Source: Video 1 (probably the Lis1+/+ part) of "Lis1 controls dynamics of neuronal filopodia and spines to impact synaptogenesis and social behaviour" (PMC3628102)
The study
The authors compare neurons from normal mice (Lis1+/+) and mice lacking one Lis1 copy (Lis1+/-), and ask what Lis1 does in dendritic filopodia and spines, synapse formation and social behaviour.

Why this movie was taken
It belongs to the live imaging of filopodia on immature, dissociated hippocampal neurons from newborn pups, after 2 days in culture. The single panel shows a stretch of dendrite, the long bright process, with filopodia, the thin protrusions along it. The signal, white on black, should be myristoyl-Venus, a membrane-targeted yellow fluorescent protein. Imaging was by spinning-disc confocal microscope (63X) at 37°C. The methods give one image every 2 min for 20 min (11 images); the file has about 13 distinct frames, so this timing is not certain. There is no printed clock or scale bar. The file is unlabelled: Lis1+/+ is most likely, but Lis1+/-, or a Lis1+/- neuron before or after ROCK inhibitors (Video 2), cannot be excluded.

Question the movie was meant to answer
What, if anything, do the individual filopodia along this dendrite do over the recording, in position, length and number?

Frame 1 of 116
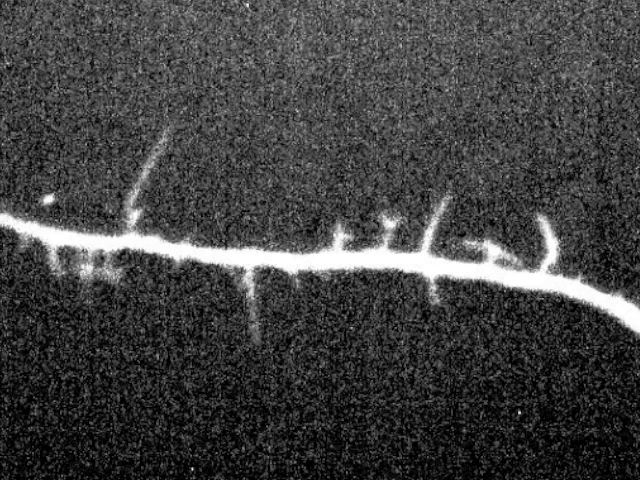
This young hippocampal neuron is studding its dendrite with filopodia, thin membrane fingers that, in other work, are built on actin filaments and sample the surroundings for axons before most spines and synapses form. Typically a filopodium lengthens when actin polymerization near its tip outpaces the rearward flow of filaments, and shortens when flow and disassembly win; Rho-family GTPases and myosin tune that balance. Lis1, best known as a dynein regulator, also influences these GTPases, so losing one copy could alter filopodial behaviour, and the recording tests this by following individual protrusions. The genotype here is not labelled.

Myristoyl-Venus marks the plasma membrane, so it reports shape rather than actin itself. At the start, the dendrite already carries roughly a dozen protrusions on both sides, at varied lengths: two long, slender ones, one on each side; a mid-length one and a hooked one farther along; and several short stubs, two with widened or forked tips. Between the mid-length and hooked filopodia, one protrusion splays into side arms close to the shaft, and a crowded group lies on the opposite side near the other end. This mixture probably reflects filopodia at different stages of growth and retraction, but a single frame cannot show which are moving.

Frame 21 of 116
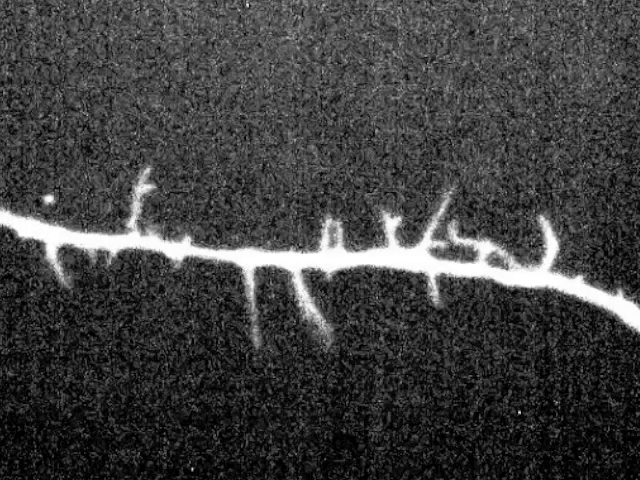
The filopodia are remodelling independently, with extension and retraction side by side on the same dendrite. A short stub on the lower side has grown into a filopodium as long as its long neighbour, which barely changed. Meanwhile the long filopodium on the opposite side has lost roughly a third of its reach and now carries a side spur. The crowded, blurred group near that end now shows as small separate stubs, and the protrusion beside it has lengthened; focus may account for part of both. The hooked one holds still.

Filopodia are also meeting. The splayed protrusion has extended an arm that ends in an upturned tip, and a side spur from the base of the mid-length filopodium reaches it, so labelled membrane now runs continuously between the two. One stub has become two fingers that are also linked near their tips. These could be touches between sister protrusions or only overlap, since a membrane label cannot show adhesion.

Opposite outcomes so close together argue for local control, probably each filopodium's own balance of actin assembly against rearward flow and disassembly, rather than a dendrite-wide signal. Most bases stay put, so change occurs mainly in the shafts and tips. This is a single imaging step, so about 2 minutes if the exposures are consecutive at the stated interval.

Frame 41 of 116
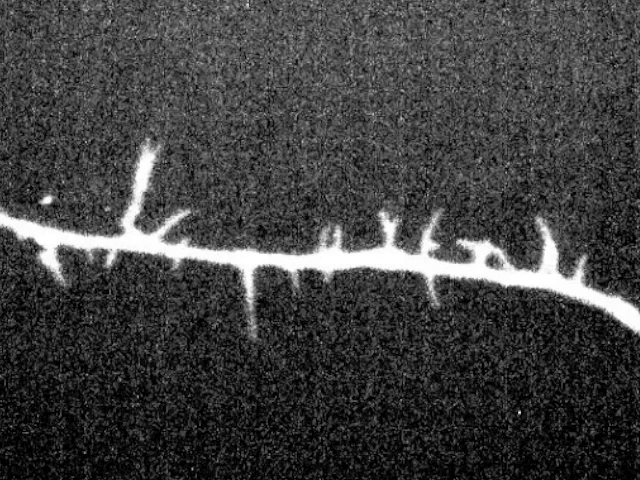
The filopodia are reversing direction, so growth in one interval does not commit a protrusion to persist. The lower filopodium that had just extended has collapsed to a short stub, less than a quarter of its previous length, while its equally long neighbour is only slightly shorter. Across the dendrite, the long filopodium that had shortened has re-extended; it is now thicker, with a blunt, frayed tip and no distinct spur. The spur may have retracted or come to lie alongside the shaft, and more actin bundles or membrane could explain the thickening, though a return to focus may contribute.

A new filopodium has emerged beside its base, and another has grown from a small bump beyond the hooked one. Meanwhile, the mid-length filopodium has lost about two fifths of its length, and the splayed protrusion's arm has pulled back from its spur, leaving a clear gap. The two paired fingers have also separated at their tips. Both links were therefore brief, which favours touch or overlap over membrane fusion.

Additions and losses thus run together, supporting local control. Retraction from stable bases probably reflects rearward flow and disassembly overtaking assembly; a stub left in place might allow regrowth.

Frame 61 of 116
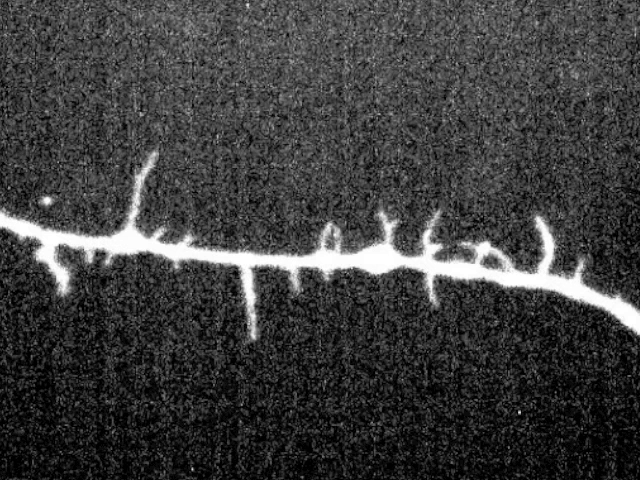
The dendrite keeps remodelling filopodia over fixed bases, with loss and growth still mixed. The newcomer beside the long upper filopodium has retracted to a stub, so it was short-lived, while the lower protrusion near the same end has lengthened into a bent finger with a blunt tip. The long filopodium is slightly shorter but much thinner and kinked, above a broadened base. The long lower filopodium has meanwhile become brighter at nearly the same length, so a focus change common to both cannot explain the thinning. The upper one has probably lost membrane, or a second strand that lay alongside it, although a local tilt in focus remains possible. The hooked one has also thinned and curved at nearly constant length.

The two neighbouring fingers meet at their tips in an arch once more, so this link can form again after separating. The splayed protrusion's arm still points toward the spur at the mid-length filopodium's base, but a gap remains between them.

A swelling has formed in the shaft beneath the forked filopodium: the dendrite is about one and a half times as wide there as before, while the shaft on the side toward the mid-length filopodium has narrowed. That pattern fits cytoplasm gathering locally, perhaps around an organelle, but the membrane label shows only the outline.

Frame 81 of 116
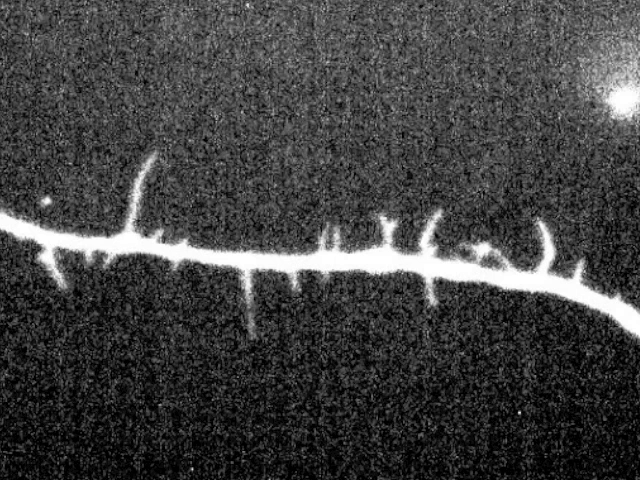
The dendrite is in a quieter phase: its filopodia mainly bend, straighten and release contacts, with little net change in length or number. The two fingers that formed an arch now stand apart again, so their link has formed and released more than once, which favours transient touch or overlap over membrane fusion, although a thin bridge could have left focus. The splayed protrusion's arm has curled down into a faint loop toward the shaft, instead of pointing at the mid-length filopodium's spur.

The bent lower finger has straightened and thinned, while the long upper filopodium has lost its kink and broad base. Such bending probably reflects shifting tension and adhesion along the actin core. The mid-length filopodium looks thicker, but the long lower one looks fainter at nearly the same length, so focus may explain part of both.

The swelling beneath the forked filopodium stays in place and remains almost as wide. It stands out less because the narrowed shaft beside it has filled out again. That argues against cargo simply passing through, and favours a local store of cytoplasm or an organelle held there. Bases remain fixed throughout.

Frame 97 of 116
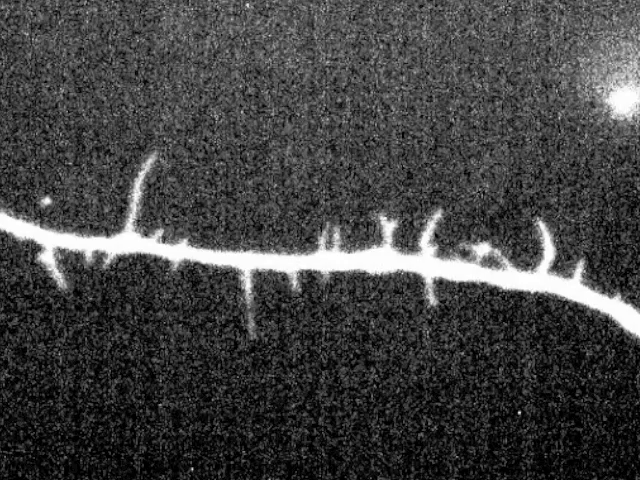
The dendrite shows no measurable filopodial change here: every protrusion keeps the same length, bend and base, including the forked filopodium, the splayed protrusion with its looped arms, and the hooked one. Even the fine background grain appears the same, which living membrane imaged afresh would not give, so this is most likely one exposure held on screen rather than a new time point.

The stillness therefore says nothing about whether actin assembly and rearward flow have come into balance, or whether the filopodia have stabilised. The quieter phase noted earlier still rests only on the preceding comparison, and this interval should not be counted as added filopodial lifetime.

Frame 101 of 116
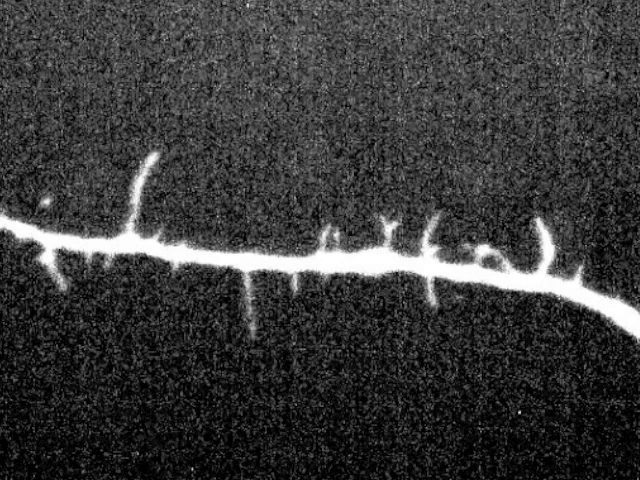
The dendrite stays in its quieter phase, and because this is a genuinely new exposure, it gives that phase the second comparison the held image could not. Both long filopodia, the hooked one and the lower finger that had straightened keep nearly the same length on the same bases, so their assembly and retraction roughly cancel over this interval.

Remodelling continues on a finer scale. The splayed protrusion has lost much of the faint loop on the side facing the mid-length filopodium, while its other arm still arches back to the shaft as a clearer ring. The lost arm has probably retracted or left focus. One of the paired thin fingers leans toward the other again, but a gap still separates their tips, so no new contact is shown.

The shaft beneath the forked filopodium is still swollen, and the thickening now spreads a little toward the paired fingers. It has therefore lasted through three exposures, which fits slow local redistribution of cytoplasm better than a passing organelle.

The forked and mid-length filopodia and the small one beyond the hooked filopodium look thinner or fainter without clear shortening, while the long upper one is slightly brighter; focus is likelier than actin loss. The large blurred body that appeared far from the shaft in the previous exposure has gone and was never connected to a filopodium. The small labelled body across from the lower finger remains.

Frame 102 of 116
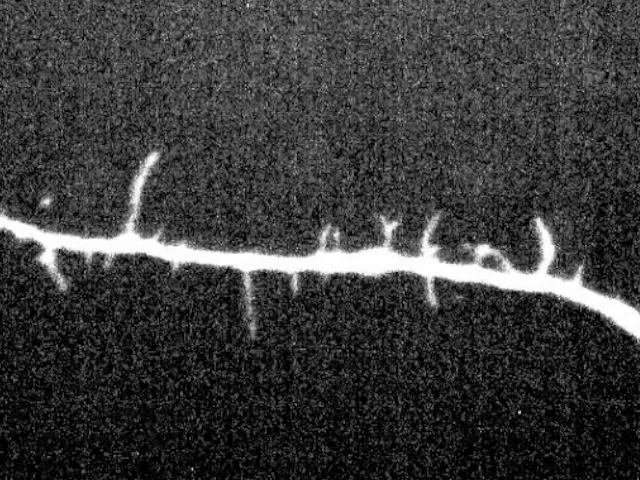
The dendrite shows no filopodial change here: both long filopodia, the hooked one, the paired thin fingers and the ring-like arm of the splayed protrusion keep the same length, bend and base. The background grain also repeats, so this is the same exposure still held on screen. The stillness therefore says nothing new about the balance of actin assembly and rearward flow. The leaning but separate tips of the paired fingers, the closed look of the ring and the spread of the shaft swelling remain single observations. The evidence for a quieter phase still rests on the comparisons between distinct exposures.

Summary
This immature dendrite carries filopodia, membrane fingers that in other work depend on actin assembly balanced against myosin-driven rearward flow (PMC9998662). Myristoyl-Venus reports their outline, not actin or signalling.

The movie holds only six distinct exposures, first shown at frames 1, 21, 41, 61, 81 and 101. That is about 10 minutes if they are consecutive at the stated 2 minutes, or 20 minutes if they sample the whole recording.

Between frames 1 and 21, one lower stub lengthened greatly while the long upper filopodium shortened, and two pairs of protrusions became linked. By frame 41, both length changes had reversed, both links had opened, a new filopodium stood beside the long upper one, and another had grown beyond the hooked one. By frame 61, the first newcomer was a stub, the paired fingers had met again, and the shaft had swollen beneath the forked filopodium. The second newcomer and the swelling lasted to the end.

In the last two exposures (frames 81 and 101), the filopodia mostly bent and separated, with little net change in length. Frames 97 and 102 repeat earlier exposures. Opposite behaviour among neighbours favours local control, probably within each filopodium.

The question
The movie answers this partly. Filopodia mostly keep their basal positions while their shafts and tips bend, lean, extend and retract. Frames 1, 21 and 41 show length changes in both directions; frames 41 and 61 show one short-lived addition. From frame 1 to 101, the long upper filopodium ends somewhat shorter, the mid-length one ends roughly two fifths shorter, the lower finger that had bent ends longer, and the long lower and hooked filopodia change little. Additions and losses leave overall number roughly similar, although focus changes and the crowded group prevent an exact count. One filopodium can extend and collapse within two imaging steps, so faster events would be missed, and rates and lifetimes remain uncertain. Another unlabelled movie from the paper, probably this neuron's partner in Video 1, also shows filopodia on mostly fixed bases. Without genotype labels, the two cannot show an effect of Lis1.

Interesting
1. The long lower filopodium persists at nearly constant length while a nearby one extends and collapses. Local adhesion or a stabler actin core could explain this. I am confident of the difference, not of its cause. Imaging F-actin and an adhesion marker together, with faster z-stacks, would test it.

2. The splayed protrusion's arm joins a spur from the mid-length filopodium's base at frame 21 and has released it by frame 41; the link does not re-form. The paired fingers are joined at frames 21 and 61 and apart at frames 41, 81 and 101. Brief self-contact is plausible, but overlap is equally possible. The mid-length filopodium shortened in the same step that its link opened, which may be coincidence. Super-resolution volumes could show whether membranes touch; photobleaching one arm could test membrane continuity.

3. The shaft widens about one and a half times beneath the forked filopodium at frame 61 and stays wide through frame 101, while the narrowed shaft beside it refills. A held organelle or local cytoplasm fits this better than passing cargo, and could matter because Lis1 regulates dynein. I am fairly confident that the swelling persists, but not of its cause. Organelle and microtubule markers, imaged every few seconds, would test whether cargo is held there and whether nearby filopodia respond.

